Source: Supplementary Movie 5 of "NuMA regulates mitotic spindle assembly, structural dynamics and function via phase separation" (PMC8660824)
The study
The authors work with cultured human cells and study how NuMA, a large protein that is in the nucleus in interphase and at the mitotic spindle poles in mitosis, is organised in dividing cells and what it does for the spindle. They use live imaging, photobleaching, mutants, protein depletion and chemical treatments.

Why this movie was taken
It is part of testing the physical nature of NuMA assemblies. The cells are HCT-116 (NuMA-mACF line) in which endogenous NuMA is tagged with mClover (green, the only channel shown). They were treated with 10% 1,6-hexanediol, a compound thought to disrupt weak hydrophobic interactions, and filmed immediately afterwards. No nocodazole was added, so microtubules were not depolymerised by drug; a companion movie shows nocodazole-treated cells. Single panel with a field of many cells. The description says one image every 3 s, but the file has 18 frames and its printed clock runs from 0 to about 1 min 39 s (about 6 s per frame on average). Scale bar 10 µm.

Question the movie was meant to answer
Does 1,6-hexanediol affect the distribution and brightness of NuMA in these cells, and if so, where and when?

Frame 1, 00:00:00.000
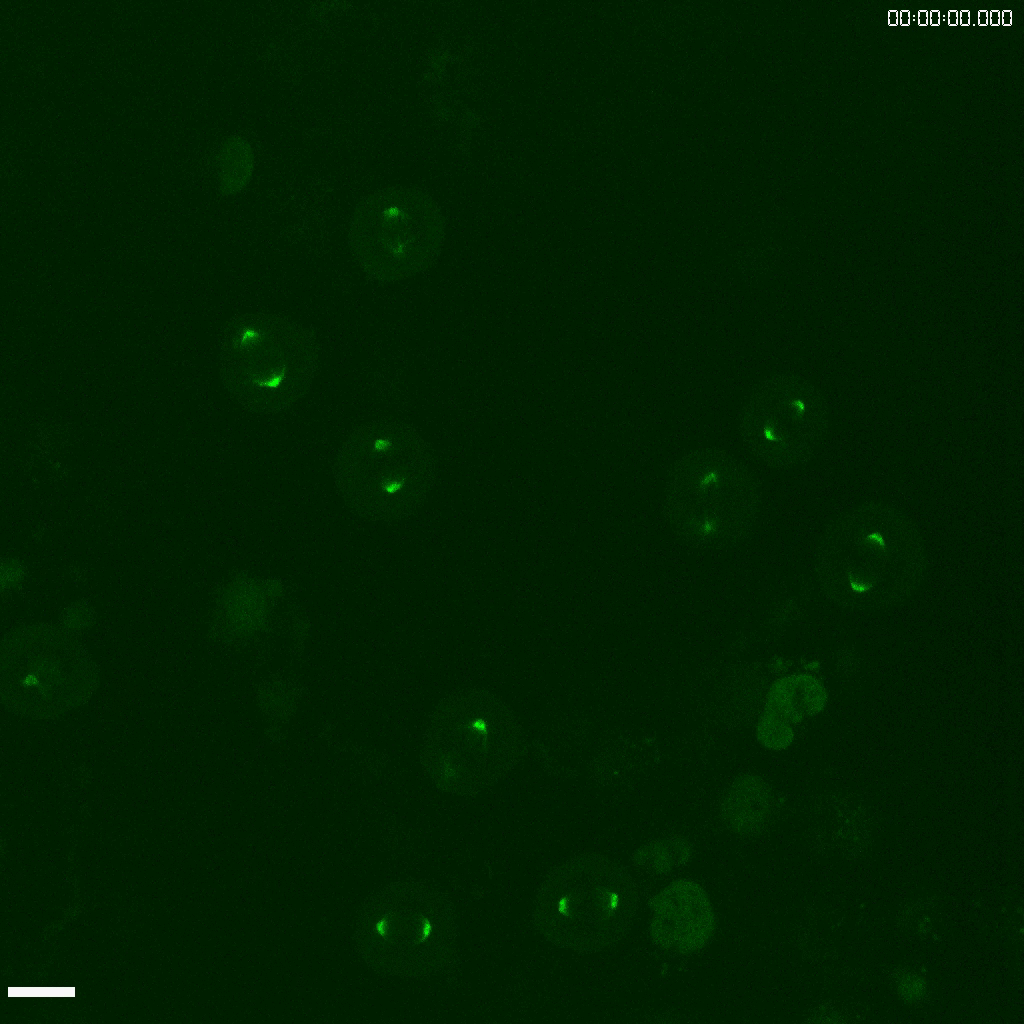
NuMA is a long coiled-coil protein that changes job with the cell cycle. In interphase it is held in the nucleus. At mitotic entry the nuclear envelope breaks down and releases it. Laser cuts in mammalian spindles show that NuMA can reach microtubule minus ends without dynein and then brings dynactin and dynein there, so that the ends are pulled together into poles (PMC5706958). How the molecules hold together there is the open question: stable coiled-coil and microtubule binding, or many weak, exchanging contacts as in a condensate. Hexanediol probes this by weakening hydrophobic contacts, but it is not specific: even 1% strongly impairs kinases and phosphatases in vitro (PMC7948595), and at 10% it could also disturb membranes or microtubules.

At time zero the mClover-NuMA is still in its normal arrangement. About ten rounded mitotic cells concentrate it in two compact caps or crescents roughly 6 to 8 µm apart, some with arms reaching along the spindle, as expected where minus ends gather. This suggests bipolar spindles near metaphase, although chromosomes are unlabelled. A weak cytoplasmic haze marks a less concentrated pool, and cortical NuMA is not evident. Cells with one dim or missing pole probably have tilted spindles. Neighbouring interphase nuclei hold NuMA diffusely, with darker areas that are probably nucleoli, and provide an internal comparison. Any very fast drug effect could precede this frame.

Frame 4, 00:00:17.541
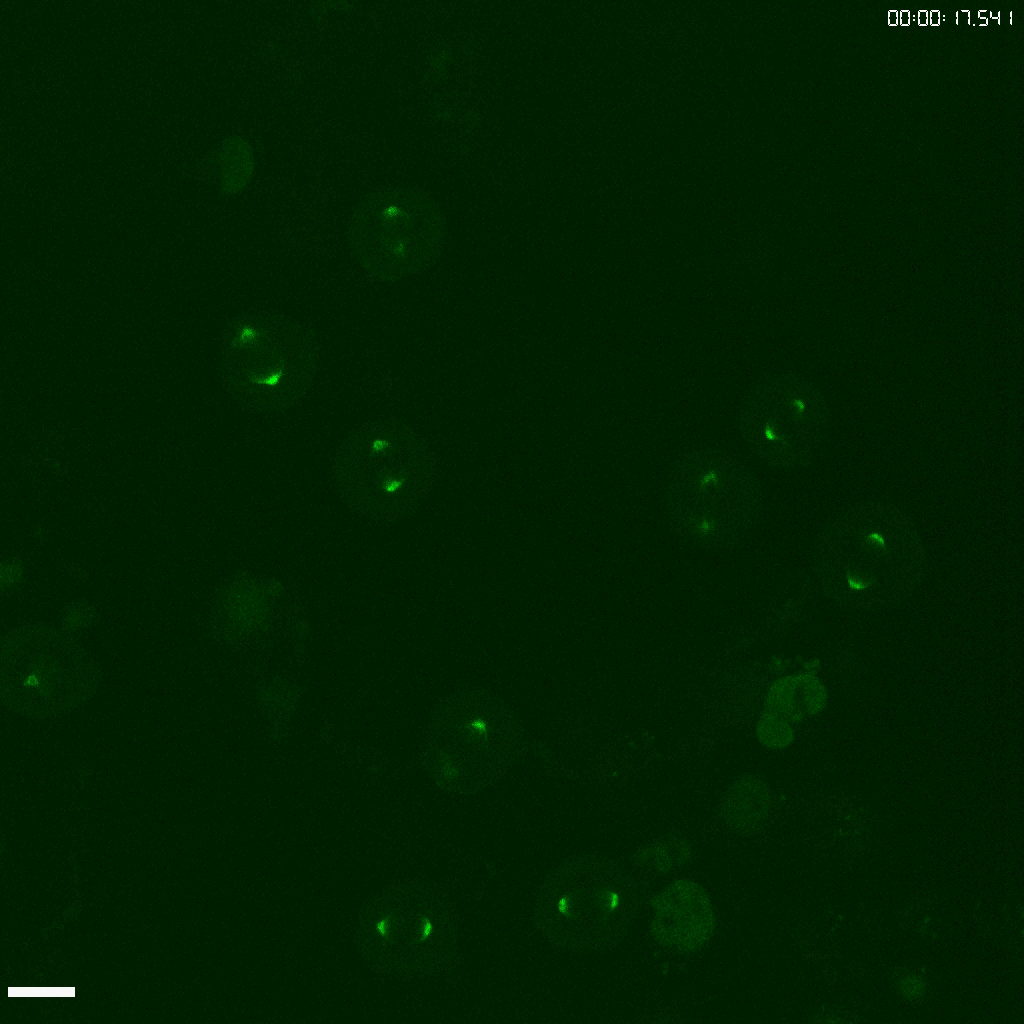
The spindle poles keep their NuMA through the first 17.5 s of recording. Each mitotic cell that began with two caps still has both, the crescents keep their shape, and the poles stay about 6 to 8 µm apart, so the spindles have not visibly collapsed. Most caps fade slightly, typically by about 15%, but the folded and round interphase nuclei fade by the same fraction. A loss shared by diffuse nuclear NuMA and assembled pole NuMA is most simply bleaching, not release from the poles. The cytoplasmic haze also weakens slightly, whereas much released NuMA should brighten it.

Hexanediol can dissolve some condensates rapidly, so this persistence argues against pole NuMA being held only by rapidly dissolving weak contacts. Microtubule binding or coiled-coil assembly could be retaining it. However, how quickly the drug reached an effective concentration inside these cells is unknown, so a delayed response remains possible.

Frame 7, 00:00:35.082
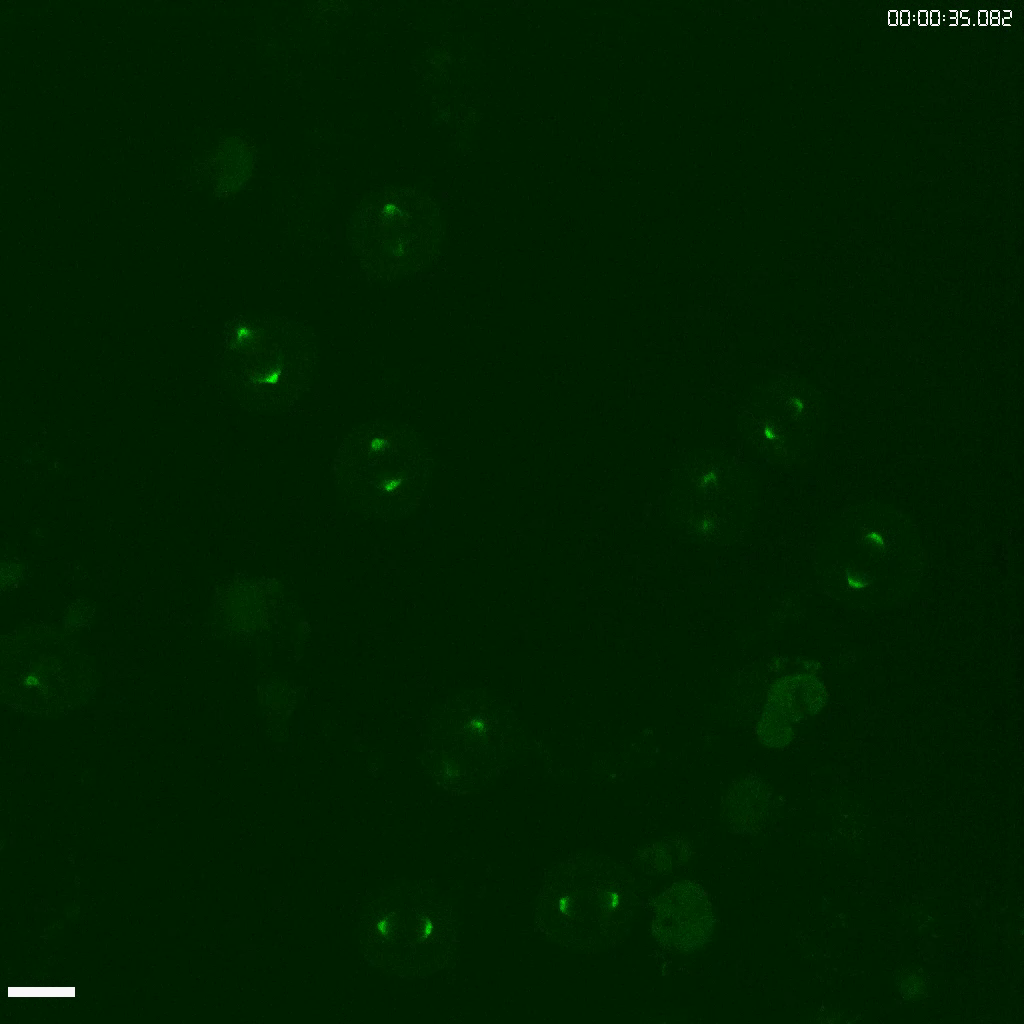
The mitotic cells still hold NuMA at their spindle poles 35 s into the recording, with no general sign of a delayed release. Every cell that had two caps keeps both, including those with a faint second pole, and the bent crescents and short arms along the spindle remain recognisable. Pole spacing is essentially unchanged, so the microtubules probably still support the spindles, although tubulin is not labelled.

Most caps have now lost about 15% since the start, less than the roughly 25% lost by the folded and round interphase nuclei, and the cytoplasmic haze dims as well. Bleaching explains this more simply than NuMA dissolving, which should lower the caps faster than the nuclei while raising the surrounding soluble pool. The strong pole of the lower-middle cell is an exception: it has lost about half its signal while its faint partner barely changes, probably because that tilted spindle is shifting through the optical section, though an early local loss is possible. Persistence elsewhere strengthens the case for retention so far, but cannot separate NuMA self-assembly from anchoring on microtubules, which are still available here, or from slow drug entry.

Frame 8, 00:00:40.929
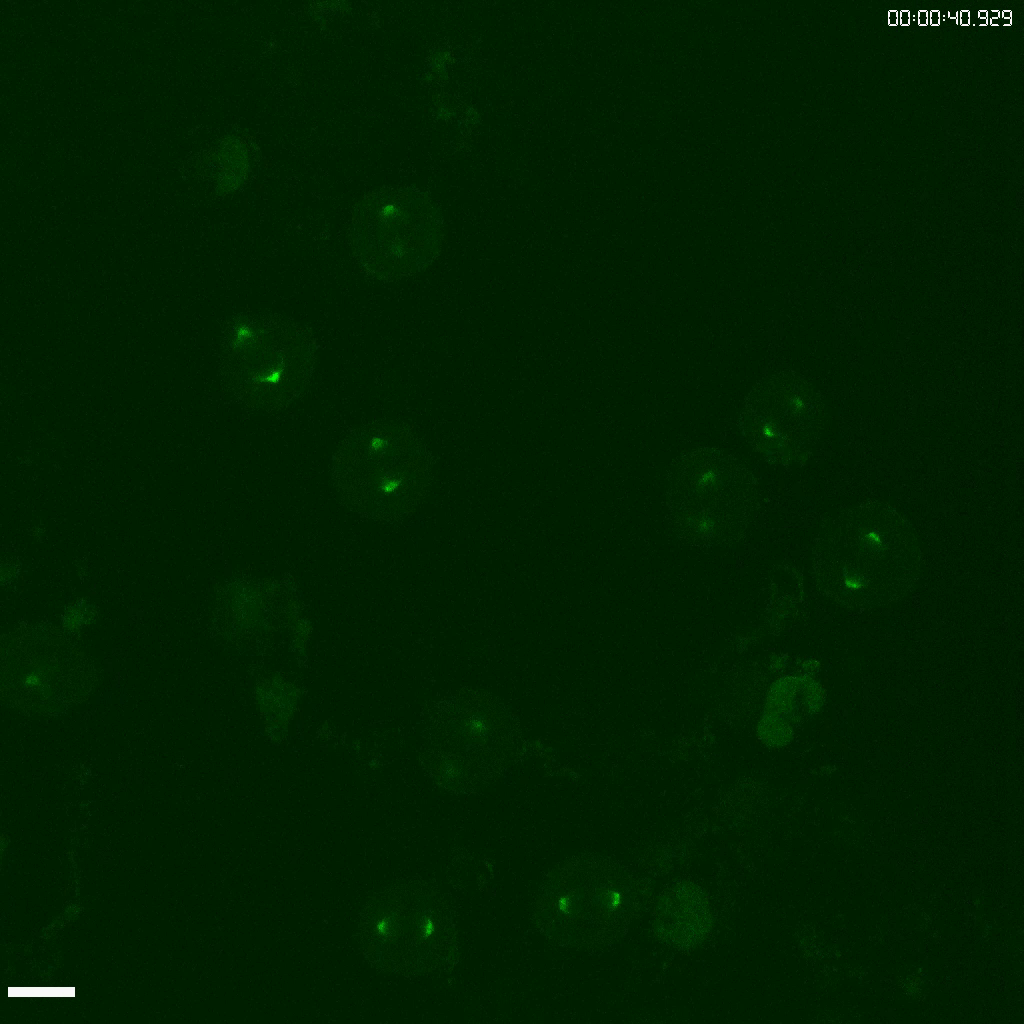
The mitotic cells still keep NuMA at both poles, but over these 6 s many caps became dimmer, typically by about 15%, and softer, notably in the cell with one strong and one faint pole in the lower middle of the field. The haze brightens in all ten mitotic cells, so their round outlines stand out. Dimmer caps with a brighter soluble pool is the pattern expected if hexanediol begins to release NuMA.

A change of optical section is the better explanation for the haze, however. The folded interphase nucleus, which has no pole NuMA to release, also brightens by about a fifth, while three dimmer nuclei at the lower right, including the one below the folded nucleus, lose about half their signal or almost vanish, and faint, irregular material emerges between cells. Stage drift or drug-induced changes in cell shape could cause this.

The sharpest poles, in the two lowest mitotic cells, keep their paired caps and spacing, so spindles have not visibly collapsed. The caps dim while haze and folded nucleus brighten, so the first release may be starting, but it is unproven; a continued fall at the poles without a matching nuclear loss would support it.

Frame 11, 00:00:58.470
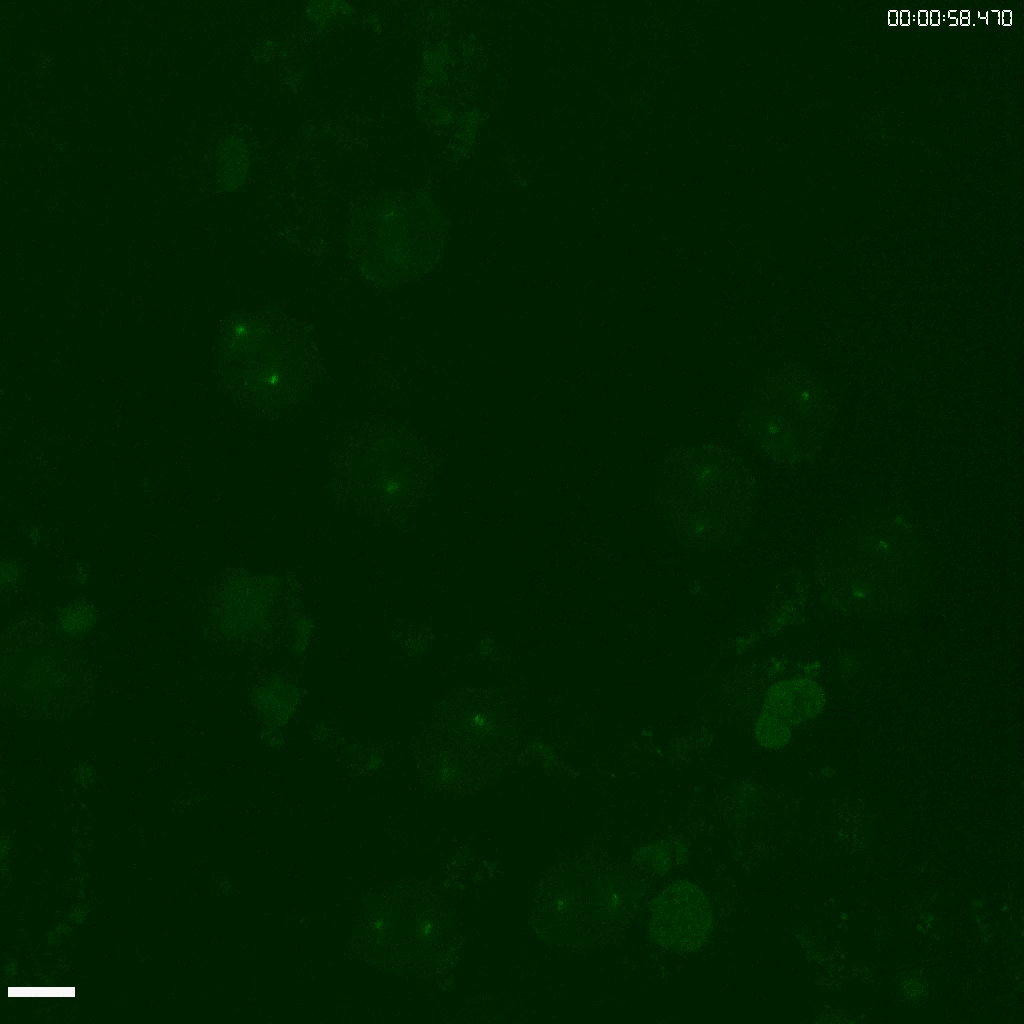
NuMA is now leaving the spindle poles in nearly every mitotic cell. Over 17.5 s most caps lose about two-thirds of their signal and the crescents lose their arms, shrinking to small foci; the steepest fall comes in the first 6 s. Three poles in the cells at the left of the field have almost or completely disappeared. The folded and round interphase nuclei dim by only about 5 to 15%, so bleaching cannot explain the loss. The lower-middle cell loses only about a fifth, having dimmed earlier, and its brighter pole becomes more compact. The nuclei regain their fuller outlines and the lobed one beside the round nucleus reappears, so the optical section is still moving and may exaggerate some losses.

The cytoplasmic haze does not rise as the caps empty; it stays level or falls in the mitotic cells, so NuMA entering a soluble pool is not shown. It could be spread through a volume much larger than the caps, or lost through damaged membranes. Delayed hexanediol action on weak contacts could cause the release, but so could loss of the underlying microtubules or dynein. Paired foci remain in most cells and several pairs lie 0.3 to 1.4 µm farther apart, while a few cells widen by up to about 1 µm, probably from swelling or flattening. The spindles show no inward collapse, and the residual foci may be a more tightly held fraction.

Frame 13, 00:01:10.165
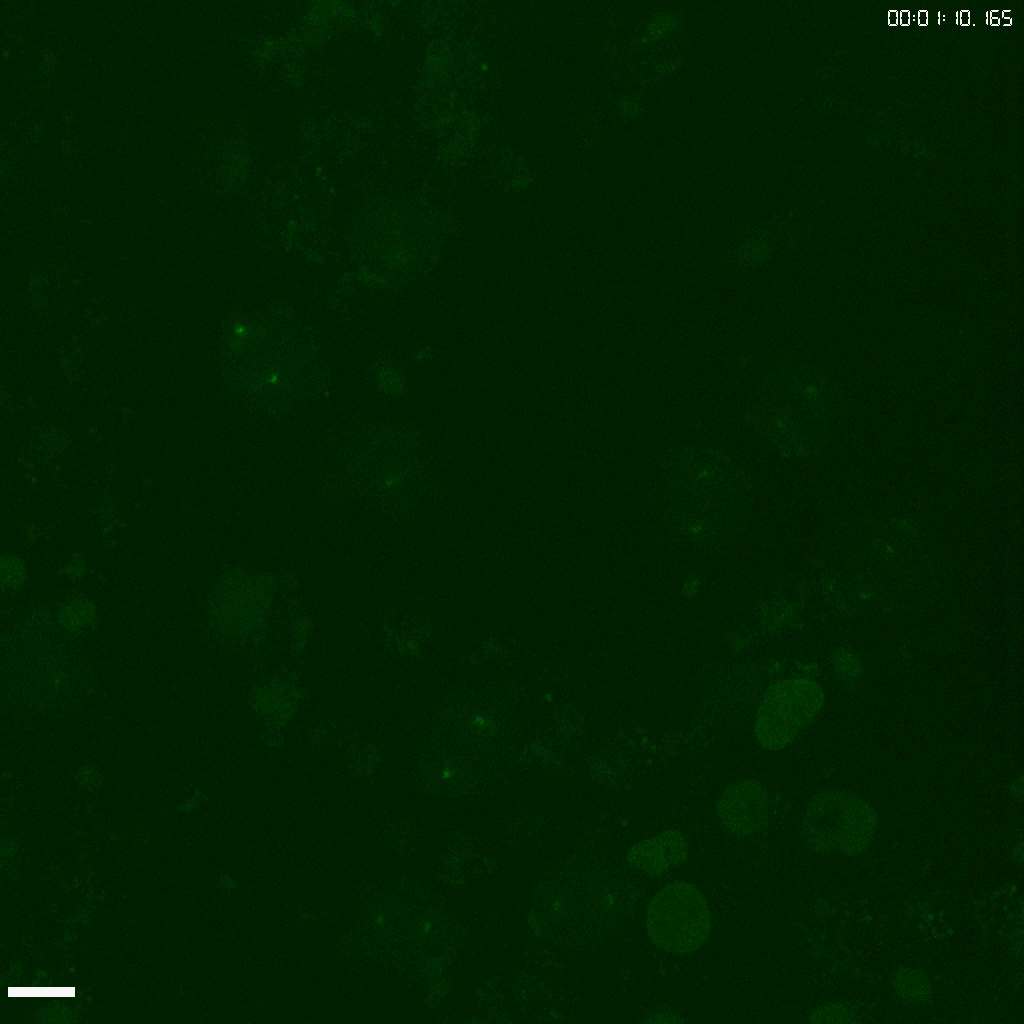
The mitotic cells now hold less NuMA at most spindle poles, but the fall has slowed and is uneven. Poles lose about a third of what remained in 12 s, against roughly 10 to 15% in the folded and round interphase nuclei. The foci dim in the two lowest mitotic cells and the upper-right one. The uppermost cell loses the focus at its originally bright pole, while a faint one emerges at the opposite pole. The upper-left cell keeps two bright foci about 9 µm apart, although one fades by about a third, and the lower-middle cell's fainter pole sharpens. These compact foci, without the original arms, favour a retained NuMA fraction, possibly held by coiled-coil assembly or microtubule anchoring.

At lower right a flat interphase nucleus with dark, probably nucleolar areas comes into view, and the dim round nucleus that faded at 41 s returns beside it. The folded nucleus loses its notch and becomes a smooth oval. Nuclear swelling could contribute, but new NuMA import is unlikely within 12 s; the optical section has probably moved toward these flatter cells, which would also take some mitotic poles out of focus. The mitotic haze weakens too, so further release into the cytoplasm is unproven.

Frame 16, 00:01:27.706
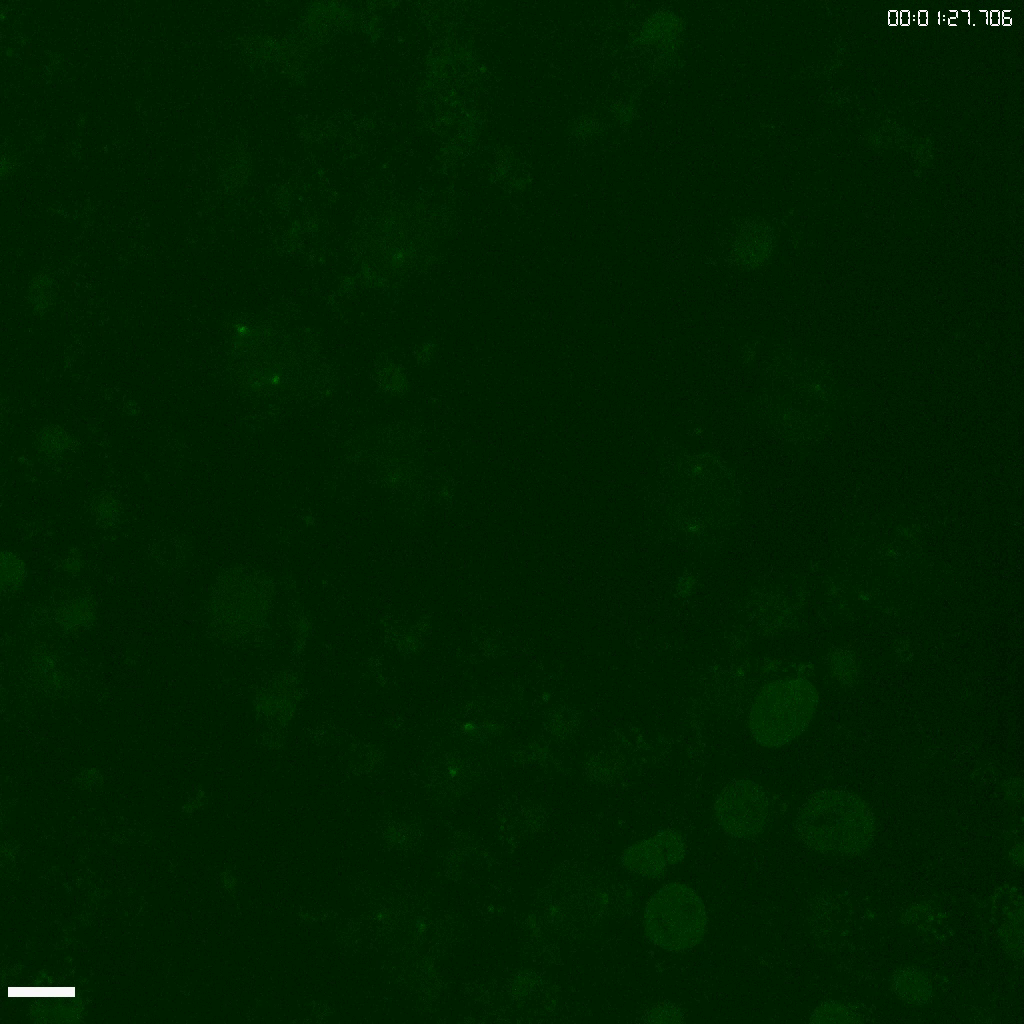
The mitotic cells lose little more pole NuMA than bleaching would remove: the foci fall by about 15% in 17.5 s, while the folded and round interphase nuclei fall by about 10 to 17%. The phase of rapid, pole-specific loss therefore seems nearly over. The foci nearly vanish in the central and upper-right cells, while the upper-left cell keeps two compact foci still about 9 µm apart. This remnant no longer looks clearly more sensitive than diffuse nuclear NuMA.

In the lower-middle cell the poles draw together, from about 9.5 to 7 µm, mostly in the last 12 s. The lowest cell's pair also closes slightly, from about 7.1 to 6.4 µm, while the upper-left and right-hand pairs hold their spacing. These spindles may be shortening as microtubules or pole anchorage weaken, or tilting, although both foci remain visible in one section.

The mitotic haze fades by much more than the nuclei, so released NuMA is not accumulating in view. Dilution by swelling, leakage through damaged membranes or a section leaving these tall cells could explain this. In the uppermost cell the faint focus that strengthens is at the pole opposite the one that disappeared, so it is not a recovery of the lost cap. The folded nucleus stays a smooth oval.

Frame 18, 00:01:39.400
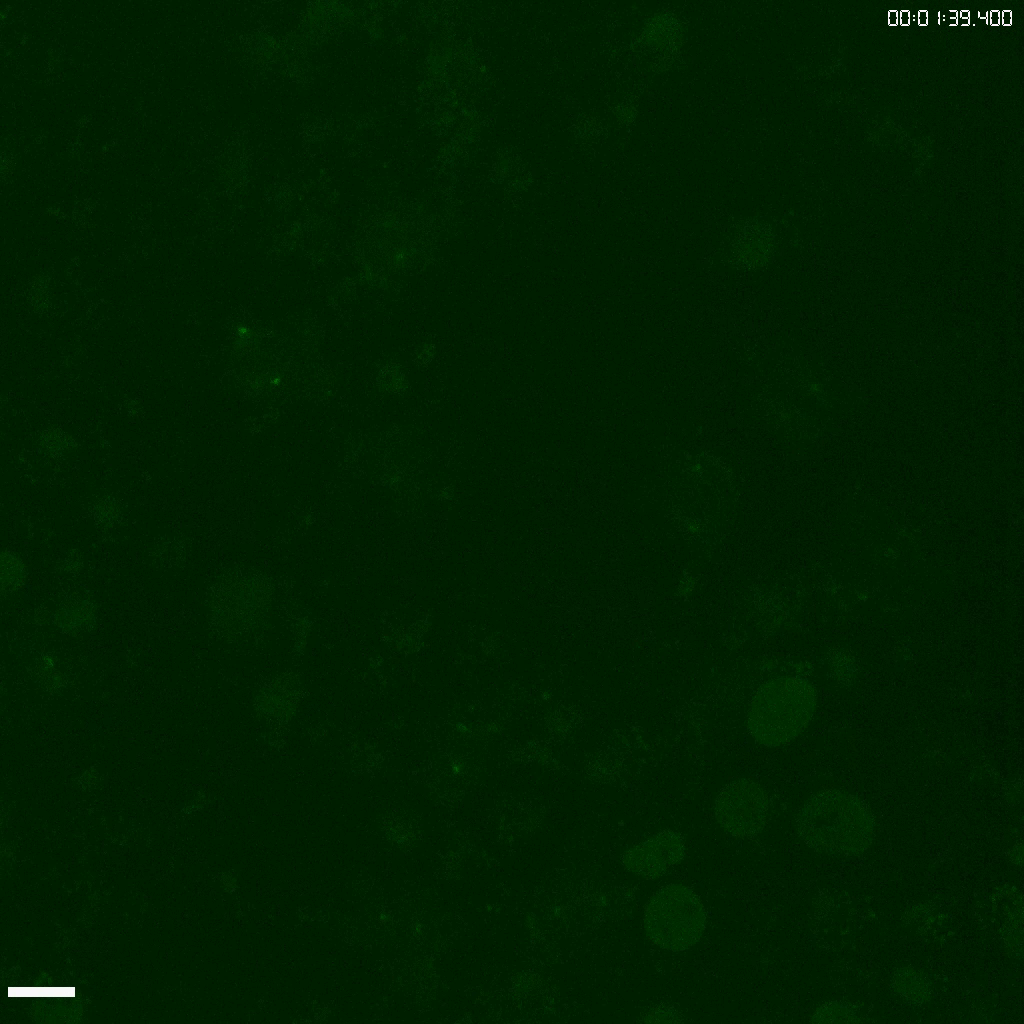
The mitotic cells are left with a small remnant of pole NuMA that fades only about as fast as the interphase nuclei, by roughly 5 to 10% in 12 s, so little further specific loss is evident. The upper-left cell still holds two compact foci about 9 µm apart.

The main change is that spindle poles approach each other in three cells of the lower field: from about 7 to 6 µm in the lower-middle cell, where one focus also fades, from 6.4 to 5.5 µm in the lowest cell, and from about 8 to 7 µm in its neighbour. Shortening over successive frames, with both foci still visible, favours a real inward movement, probably from weakened microtubules or pole anchorage, although tilting is not excluded. The response is not general: the upper-left, middle-right and right-hand pairs hold their 8 to 9 µm spacing. In the mitotic cell at the left edge a focus brightens about 4 µm from its original pole, probably the other pole of a tilted or shifting spindle, so the section is still moving through some cells.

Overall, mitotic NuMA seems more hexanediol-sensitive than nuclear NuMA, with the excess loss between about 41 and 70 s. This fits weak contacts holding much of the pole NuMA, but without a tubulin label or untreated control here, microtubule damage remains an alternative.

